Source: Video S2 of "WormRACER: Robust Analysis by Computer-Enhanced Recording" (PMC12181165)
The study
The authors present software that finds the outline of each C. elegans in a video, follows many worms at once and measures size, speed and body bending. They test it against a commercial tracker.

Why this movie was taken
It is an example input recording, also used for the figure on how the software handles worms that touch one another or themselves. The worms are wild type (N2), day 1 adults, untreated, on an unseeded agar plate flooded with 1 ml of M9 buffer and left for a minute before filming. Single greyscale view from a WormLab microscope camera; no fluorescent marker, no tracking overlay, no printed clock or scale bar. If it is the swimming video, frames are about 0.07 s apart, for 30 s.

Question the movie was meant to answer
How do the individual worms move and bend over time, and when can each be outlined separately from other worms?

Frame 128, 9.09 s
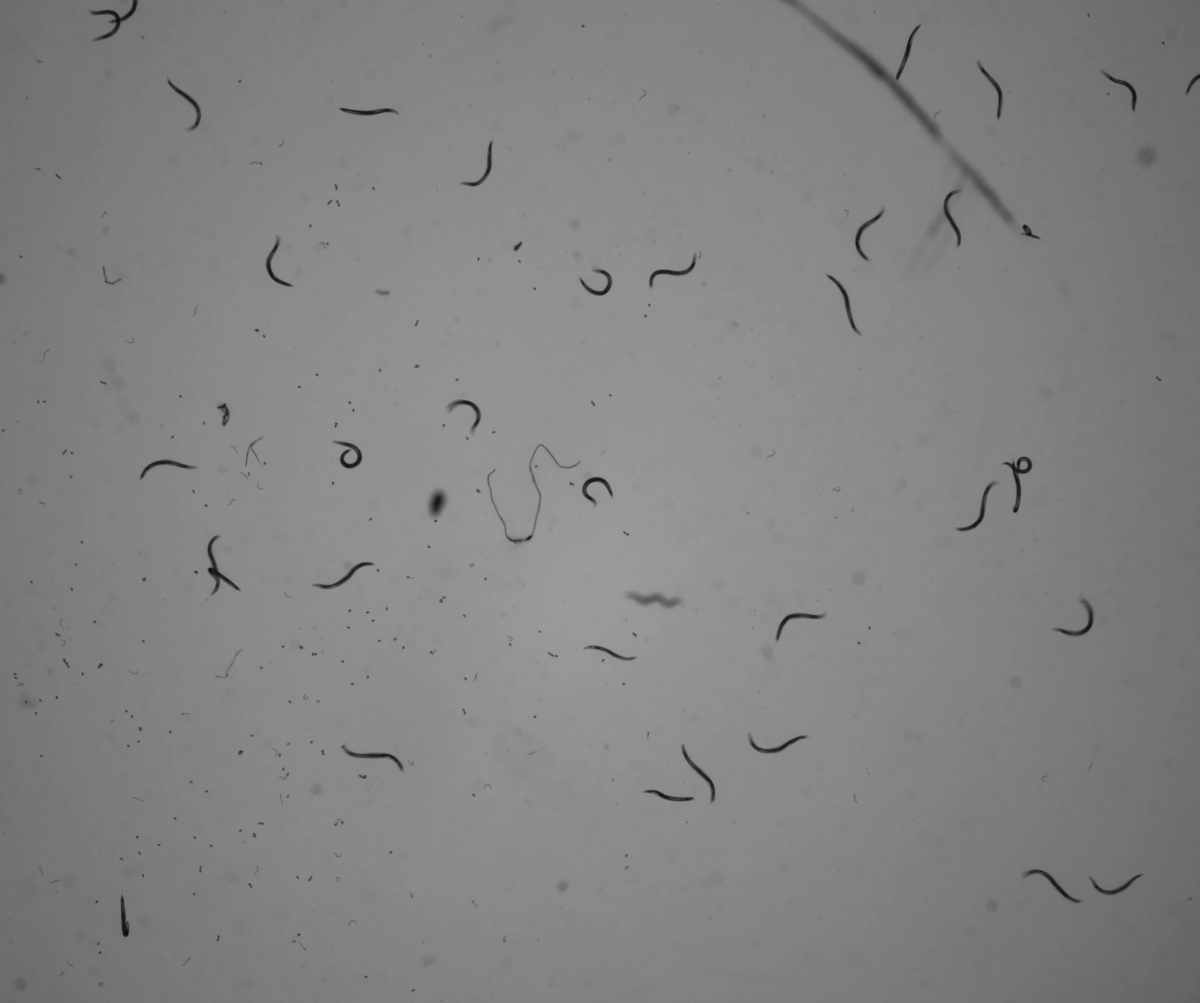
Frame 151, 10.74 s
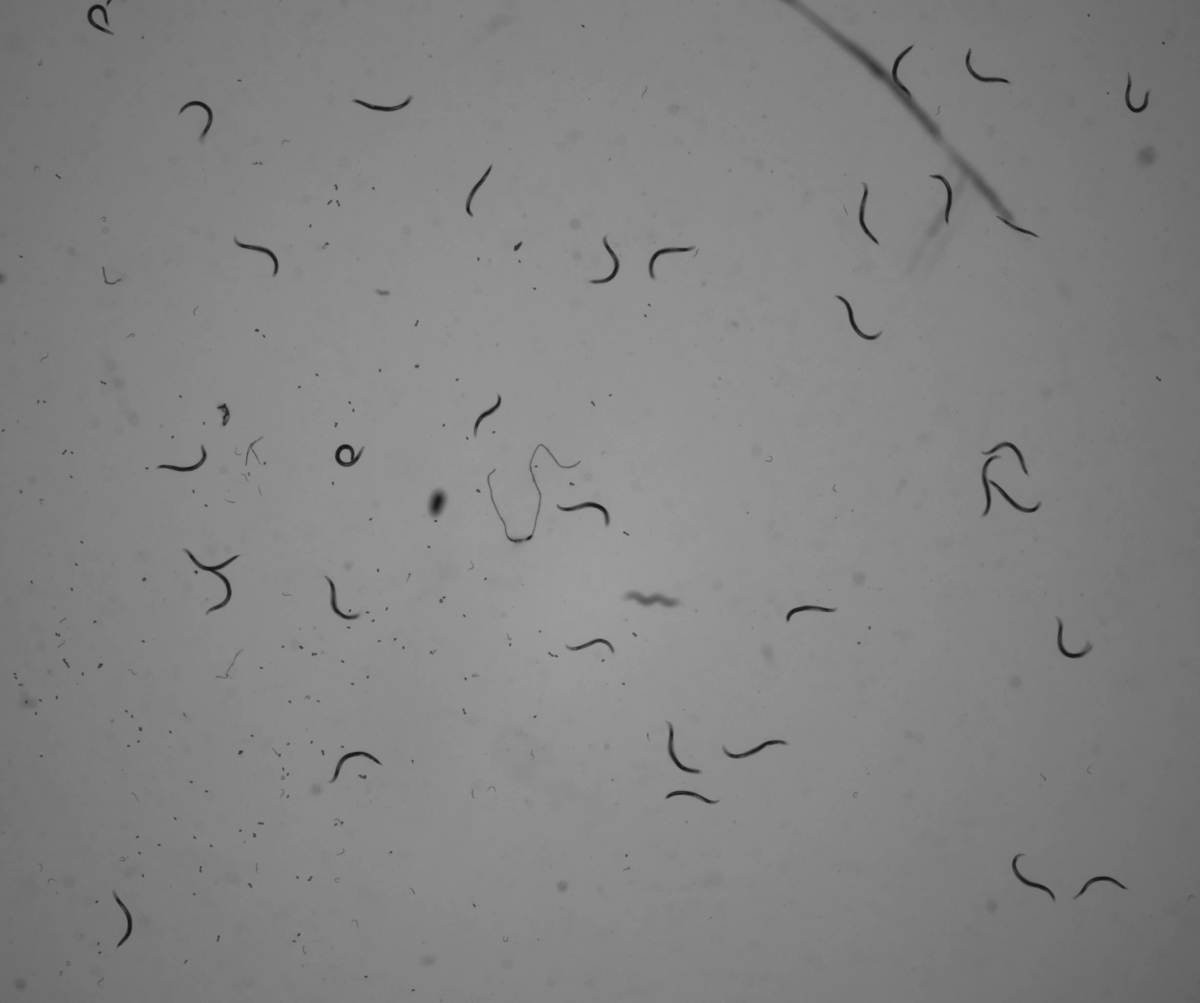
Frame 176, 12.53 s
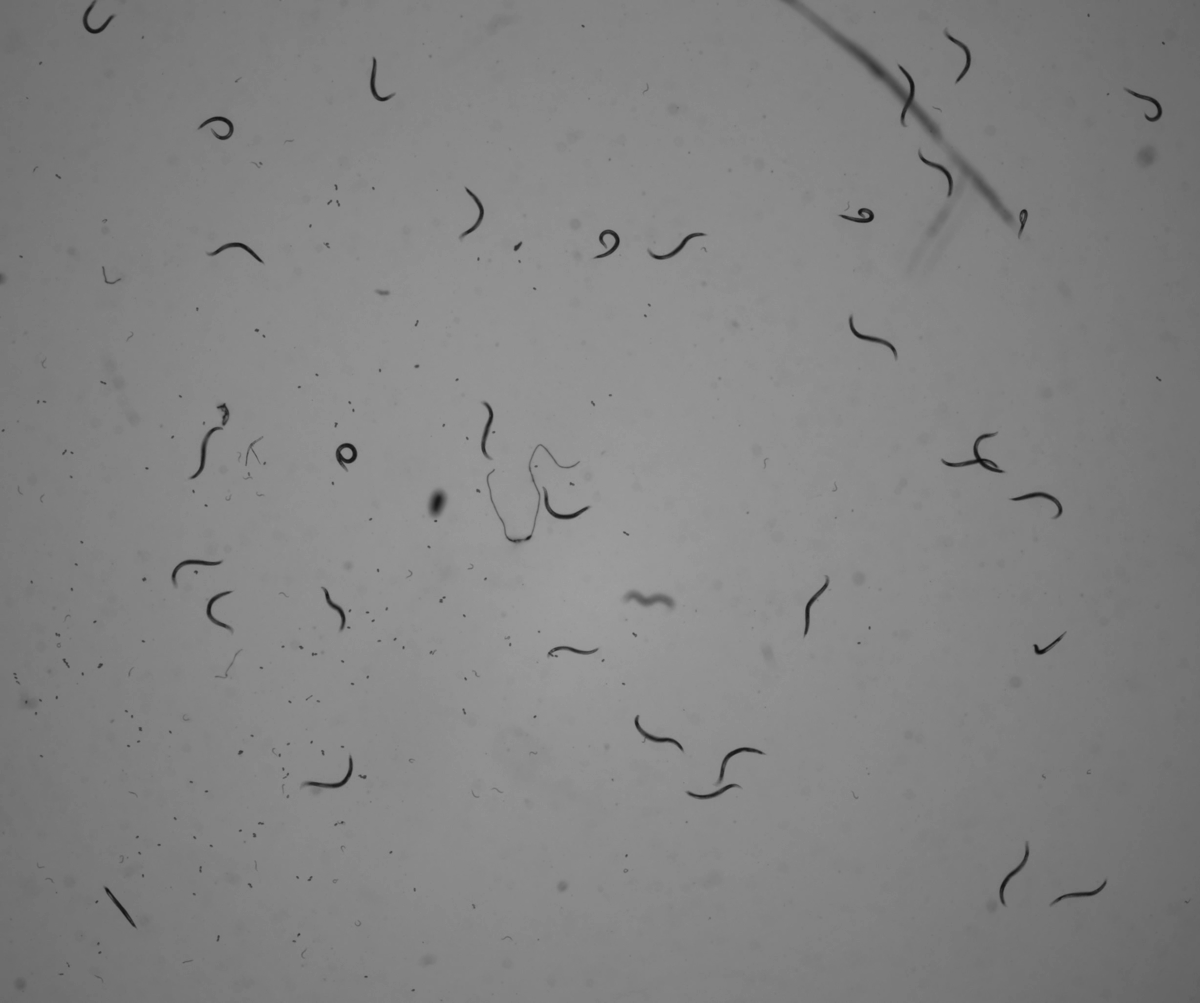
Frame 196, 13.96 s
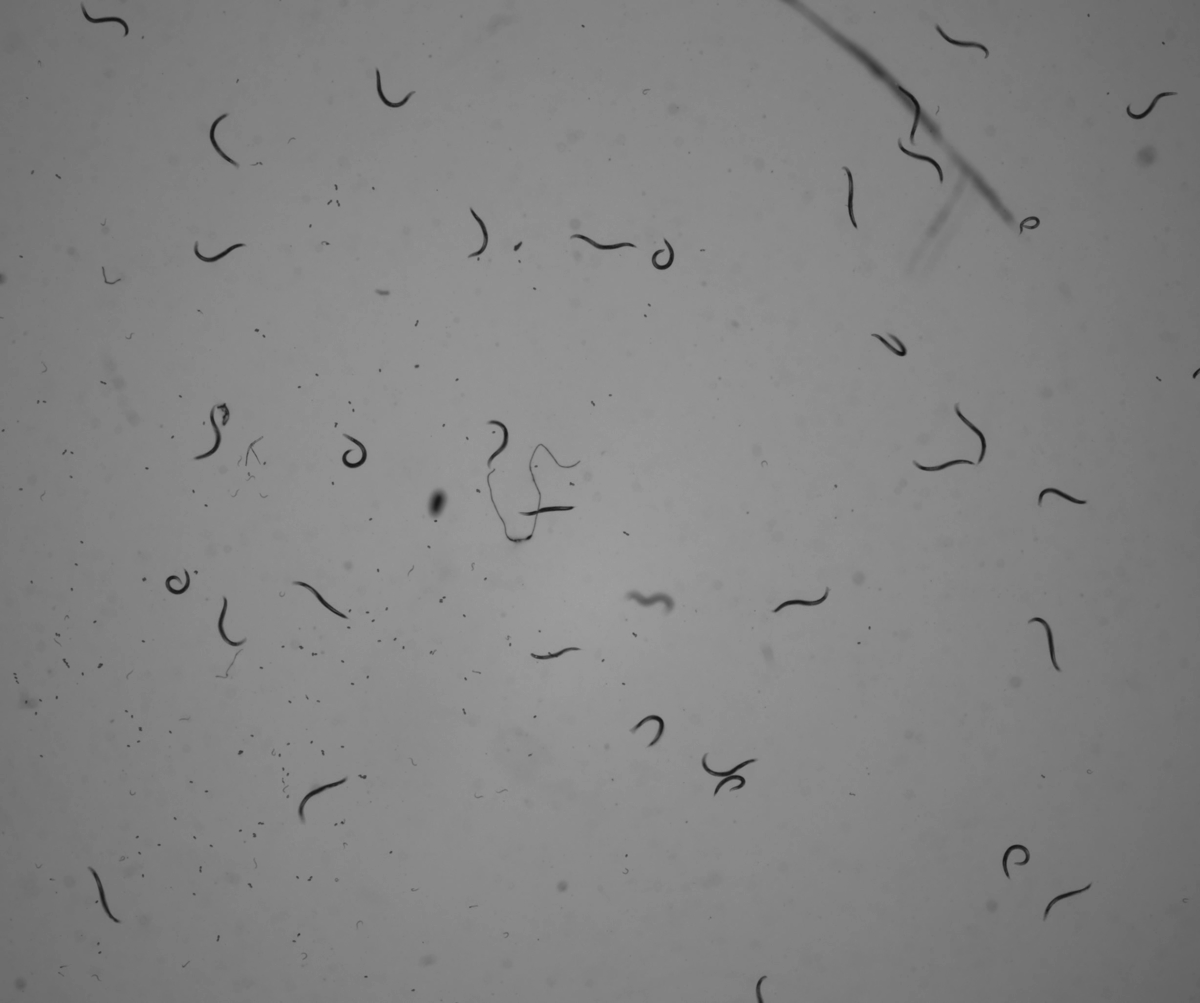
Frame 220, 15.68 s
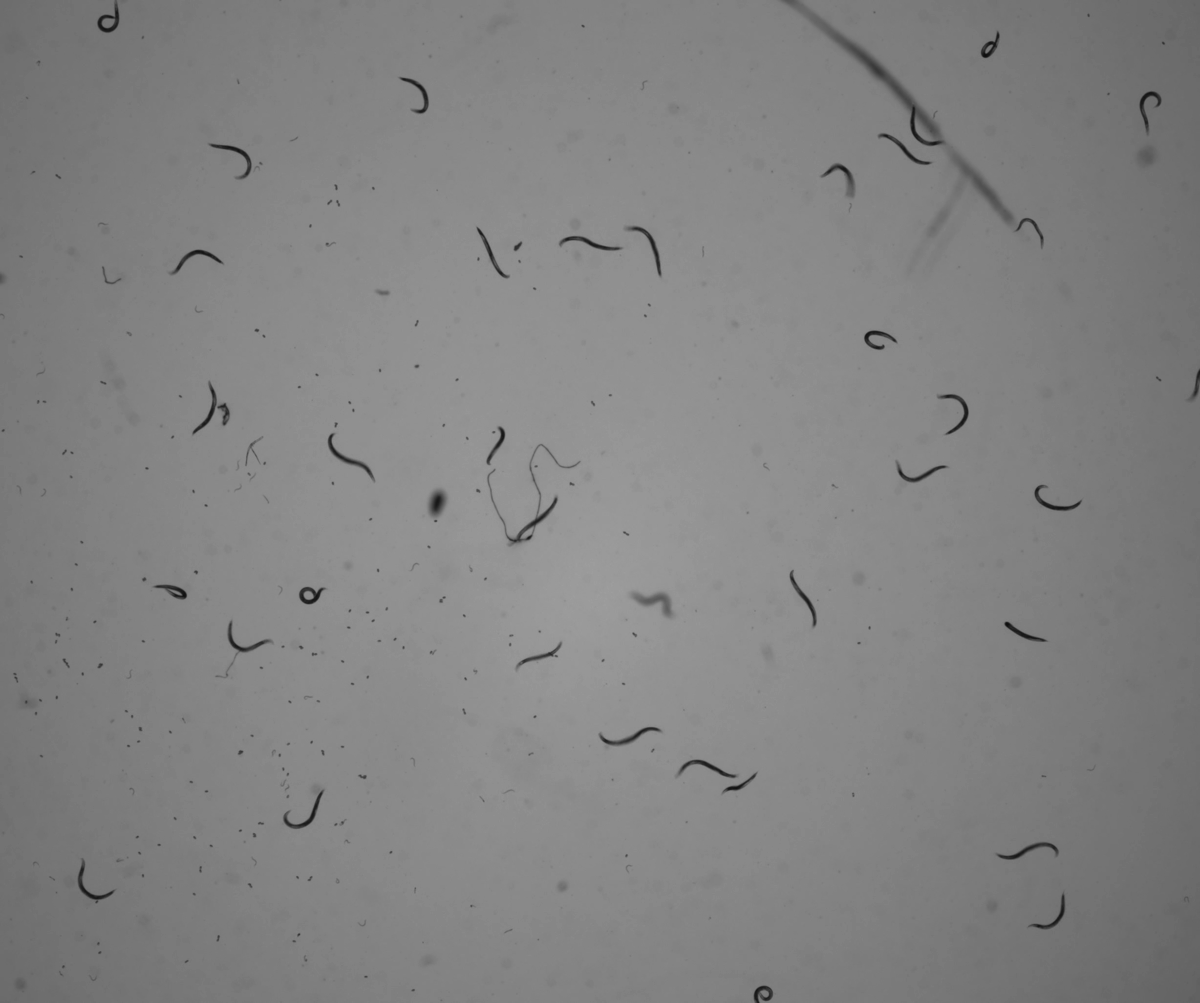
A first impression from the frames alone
A same-side coiling bout that deepens cycle by cycle and then stops, near-identical in two untreated wild types. Seen: each adult rings seven times, with a single opposite bend between rings. Ring spacing grows from about 1.5 s to over 2 s, and closure grows from about 0.3-0.4 s to over 1 s. Both adults later beat without ringing. Known: coiling and curling are recognised swimming postures. Inference: one half-cycle of the swim rhythm is progressively prolonged, as a slow modulator or an accumulating one-sided drive would do. Independent random turns would not give this order. The two bouts are offset by about 5 s, so a shared stimulus is an unlikely cause. I do not know of a description of this progression in healthy day 1 adults.

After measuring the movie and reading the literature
Two backward-swimming worms slow and coil tighter each beat
Two worms that repeatedly curl into rings are very probably swimming backwards for about 18 seconds, and almost every backward beat is slower, and each ring held as long as or longer than the last, until a deep turn and a return to fast forward swimming.

What could not be tested comes first: the head is not resolved, belly and back cannot be told apart, there is only one swimming movie, and no neural signal was recorded.

Both named worms do curl into a ring over and over, each ring held as long as or longer than the one before. In the left worm seven rings go from 0.29 to 1.57 s; in the upper-right worm seven go from 0.43 to 1.57 s, with intervals rising to over 2 s. The rings are plain in the raw frames, always on the same side, and the frames are evenly spaced. The first reader saw this correctly.

What was missed is the direction. In both worms the body waves during the bout run opposite to that worm's swimming outside it. In the upper-right worm the flip falls inside one continuously followed stretch, so it needs no guess about head and tail. Net travel flips too. Most scored stretches on the plate, 624 of 747, run with the pale end leading, so the pale end is probably the head and the coiling end the tail. That is inference: the crawling movie could not settle it.

So these are very probably reversals of about 18 s. The slowing starts with the reversal, before the rings: the full cycle climbs in 9 of 9 steps in one worm and 7 of 8 in the other. The ring hold takes most of the late growth, but the opposite bend lengthens as well, so one selectively prolonged half-cycle is only partly right. Both bouts end in a deep bend at the other end and fast beating.

Of six reversals scored, four show rising periods, two of them weakly or incompletely; one short reversal does not slow and one has too few cycles. A further track on a scratch slows strongly but its orientation is uncertain. Five tracks score as backward throughout; two of these are seen beating quickly, so they are either misassigned or counter-examples. A general rule is therefore not established.

The source paper shows one curl as a tracking pause, and I found nothing on reversals there; Figs 1, 4 and 5 were not opened as images. CeleST already describes reverse swimming, stronger tail bends in reverse, and curling, but calls reversals brief. What is left as new is the cycle-by-cycle slowing and ring-holding. The literature search matched only titles and abstracts of open papers.

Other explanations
1. First reader's reading, one half-cycle of the ordinary swim rhythm prolonged by a slow modulator or one-sided drive. For: most late growth is in the ring hold and the open time is nearly constant. Against: the wave is reversed; the other half also lengthens, B 0.44 to 0.84 s and A 0.41 to 0.70 s at row 22, and ring-free early cycles lengthen too. A one-sided drive acting within a reversal is not excluded. About 15% as the whole story.
2. Forward swimming with repeated head coils. For: the head is not anatomically resolved, and five tracks score as reverse throughout. Against: A and B would then swim backward whenever they beat fast, and so would most of the plate. About 8%.
3. Independent curls or omega turns. For: isolated rings in worms swimming forward (tracks 12, 21, 44, 46). Against: the ordering in A and B. Under 3%.
4. Mechanical: shallow fluid, stickiness or debris. For: local film depth unknown. Against: different sites, and the same worms beat fast afterwards. About 5% as main cause.
5. Segmentation or timing artefact: visible rings, threshold change and even frames speak against. Under 1%.
6. General fatigue: fast beating straight after the bout speaks against.

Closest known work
Nearest: PMC4102393 (CeleST; opened). Same: wild-type worms swim in reverse with tail-initiated waves, visible as a switched slant in the curvature map; bends can amplify in reverse episodes; curling to an O or 6 is scored. It calls reversals brief, in about 15% of 30 s trials and 1-2% of swim time. Left as new: cycle-by-cycle slowing, the ring held longer each cycle, repeated rings belonging to a reversal, and about 18 s length.
PMC5030097 (opened): single deep omega and delta coils by the head, with an escape reversal ended by an omega turn, on agar. Differs: crawling, no ring series.
PMC5780044 (opened): A-class motor neurons as oscillators for backward movement. Differs: no progressive period in the passages read.
PMC7986531 (opened): undulation frequency in both directions, crawling and swimming. No within-reversal trend in the passages read.
PMC7478975, PMC2834598 (not opened, abstracts): episodic swimming and rest.

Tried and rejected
Repeated frames: none. Threshold dependence: none of note. Head identity from crawling: failed, pale-first in 17 and dark-first in 15 tracks, because crawling worms image with little contrast between ends. Splitting half-cycles by interpolating across rings: unreliable, so only crossings in visible frames are used for half-cycles. Plate-wide slowing: not seen; among long forward segments rank correlations run from -0.56 to 0.66 and the longest rising run of cycles is 4, so mild drifts do occur in forward swimming. Against the reading: track 10 does not slow; track 15 too short; track 40 dips once; B's second cycle is shorter than its first; B was already slow before its bout; five tracks score as reverse throughout, two of them seen beating quickly. Several single reverse-scored windows (tracks 20, 28, 37, 38, 52, 64) were not analysed. First full tracking returned nothing and was rerun.

